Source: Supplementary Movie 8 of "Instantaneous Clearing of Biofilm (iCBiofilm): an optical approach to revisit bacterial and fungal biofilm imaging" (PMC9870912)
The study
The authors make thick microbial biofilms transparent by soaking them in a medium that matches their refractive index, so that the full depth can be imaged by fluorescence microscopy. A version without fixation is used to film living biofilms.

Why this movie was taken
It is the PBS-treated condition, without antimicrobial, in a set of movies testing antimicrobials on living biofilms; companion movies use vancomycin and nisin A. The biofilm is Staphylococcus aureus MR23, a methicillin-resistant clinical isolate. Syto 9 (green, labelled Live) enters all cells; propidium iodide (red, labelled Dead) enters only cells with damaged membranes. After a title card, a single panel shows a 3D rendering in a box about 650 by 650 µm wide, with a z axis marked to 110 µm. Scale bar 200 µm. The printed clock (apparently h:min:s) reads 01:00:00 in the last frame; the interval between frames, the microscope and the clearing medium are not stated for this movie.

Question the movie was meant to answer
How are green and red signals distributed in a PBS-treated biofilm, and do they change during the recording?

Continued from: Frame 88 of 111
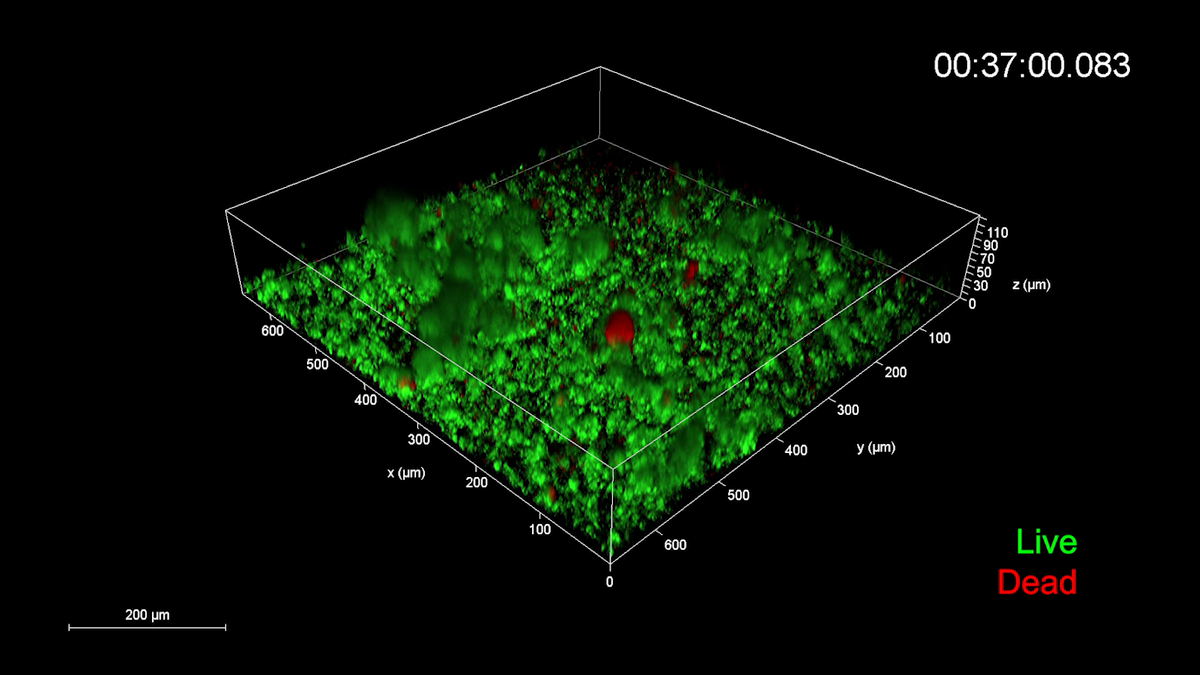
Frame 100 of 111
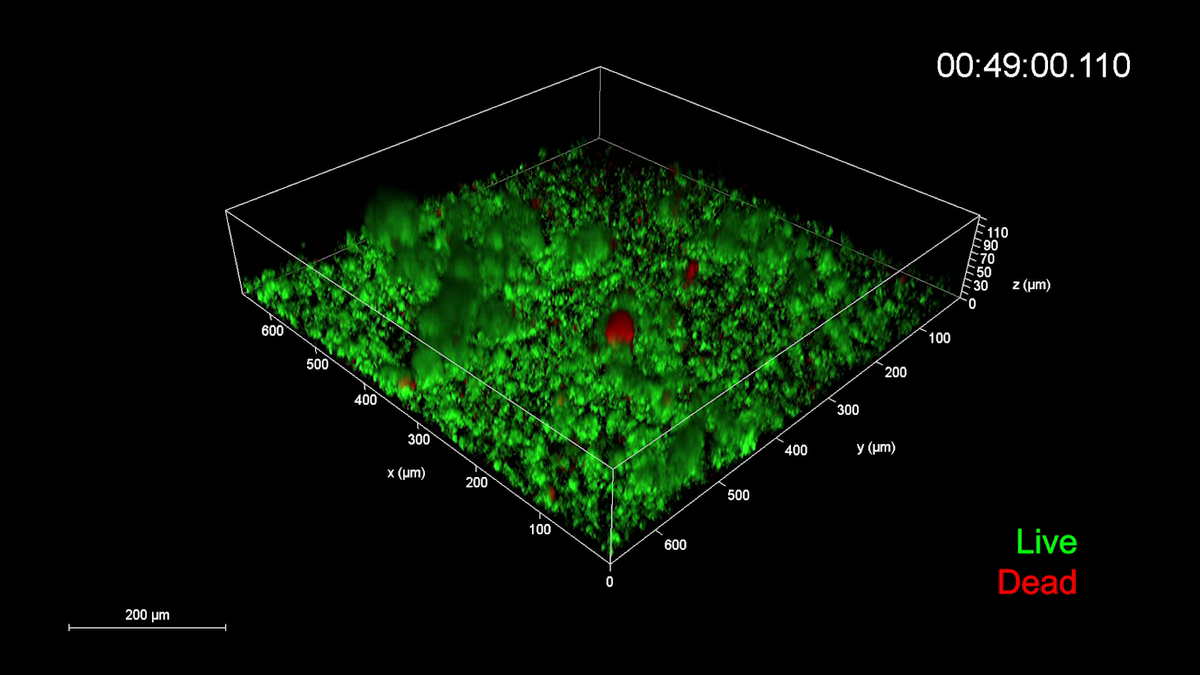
The MR23 biofilm keeps regaining Syto 9 from 37 to 49 minutes: the far-corner carpet rises from about 30% to 40% of its starting level, and more small clusters reappear there in their former places. The early dimming was therefore not loss of those cocci. Most cocci still exclude propidium iodide, the mounds neither grow nor shed visible pieces, and the damaged dome, elongated patch and specks keep their places. Some faint specks become harder to see as Syto 9 returns over them, which supports the idea that they had been unmasked rather than newly made.

The dome's lasting propidium iodide adds one point. S. aureus can secrete a nuclease that digests extracellular DNA, but here the stained nucleic acid is not visibly eroding. It is probably sheltered inside dead cocci's walls or bound in matrix, or little nuclease is active in PBS; a slow loss could still be balanced by further dye binding. With so little lasting change, a broad rise in propidium iodide within this time under vancomycin or nisin A would be hard to blame on buffer or imaging alone, if those movies used matching conditions.

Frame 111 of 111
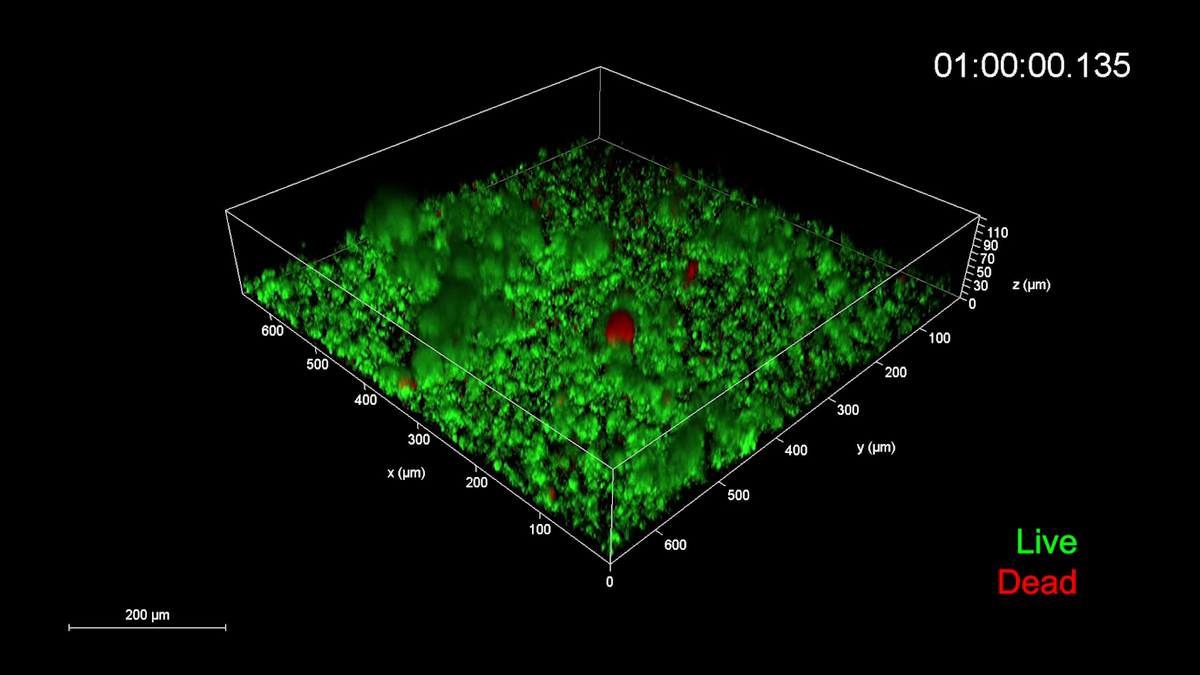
The MR23 biofilm ends its hour in PBS much as it began. From 49 to 60 minutes most cocci still exclude propidium iodide, the mounds and carpet keep their form, and no damaged site spreads. Syto 9 continues to return, to nearly nine tenths of its starting level overall and just over half in the far-corner carpet. The dome's base again shows nearly its original mix. The dome holds its propidium iodide, while several small specks have slowly lost about a fifth to a third of theirs since the start, perhaps by bleaching or dye loss.

This answers the movie's question: propidium iodide is sparse and patchy, in a few compact clusters among Syto 9-dominated cells, and the main drift was an early, partly reversed dip in Syto 9. The damage was therefore mostly inherited from growth or handling before filming, rather than produced by starvation, dyes or illumination during it.

Limits remain. Sealed membranes do not show that the cocci are metabolizing or could regrow, scattered single-cell deaths would be missed, and mound interiors stay largely hidden in this surface view. One field also cannot show how common such dead clusters are.

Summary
MR23 cocci are non-motile and stay joined by matrix, forming a low carpet with mounds tens of micrometres across. Syto 9 enters all cells, while propidium iodide reports damaged membranes or exposed DNA. At 0 min (frame 51, after the title card), most cocci excluded propidium iodide, which marked one dome 35-40 µm wide, an elongated patch and scattered specks. Through 60 min the mounds kept their shape and place, no new damaged patch appeared and none spread. The dome and elongated patch held their propidium iodide; several small specks slowly lost about a fifth to a third of theirs.

Syto 9 dipped and partly returned. It fell to about 80% of its starting level across the field by 20 min and was back to nearly 90% by 60 min. The dip was deepest in the far-corner carpet, which fell to about a fifth and recovered to just over half. The dome's base followed it, looking more propidium iodide-rich by 13 min and nearly as mixed as before by 60 min. Recovery argues against cell death, detachment or simple bleaching. Structures moved less than about 1 µm, so large drift is unlikely; dye dilution and rebinding, or a small focus change, remain possible. Without nutrients or drug, the biofilm held its architecture and most membranes stayed sealed, which does not show that the cells were metabolically active.

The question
In PBS, Syto 9 dominates the visible carpet and mounds, and propidium iodide is sparse and clustered. Propidium iodide dominates only about 0.3% of the rendered view throughout; frames 51, 76 and 111 show the same dome, elongated patch and specks. The main change is the temporary Syto 9 dip, deepest near frames 71-76 and partly reversed in frame 111. By contrast, in the companion nisin A movie the propidium iodide-dominated area of a similar view rises from about 0.3% to nearly 19% in the hour; with vancomycin it stays below 0.1%, and Syto 9 shows a similar early dip and partial return. The movie answers clearly for the large-scale pattern in this field, but only partly overall: rendered brightness is not a cell count, single-cell deaths could be missed, mound interiors are largely hidden, and there is no replicate.

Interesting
First, propidium iodide fills a compact dome beside Syto 9-dominated neighbours. A whole microcolony may have died together, perhaps through autolysis or local starvation, though DNA-rich debris is possible; propidium iodide on extracellular nucleic acids can make living adherent cells look dead (PMC6482146). Confidence is moderate that the damage predates filming, low on cause. Optical sections, DNase treatment and autolysin (*atl*) mutants filmed during growth would test this.

Second, Syto 9 dips and returns, and the dome's base and faint carpet specks look more, then less, damaged with it. The cells' balance of bound and free dye may be changing, so apparent death can rise and fall without any change in membranes. Confidence is high that the dip partly reverses, low on its cause. Raw per-voxel intensities of both dyes, constitutive GFP, and varied staining time and light dose would separate dye exchange from focus.

Third, several mounds show weaker, smoother Syto 9 than the carpet without obvious propidium iodide. They may hold fewer cells, more matrix or less dye. Confidence is moderate in the difference, low in its meaning. Matrix stains, constitutive GFP and a metabolic reporter, read section by section, would help.

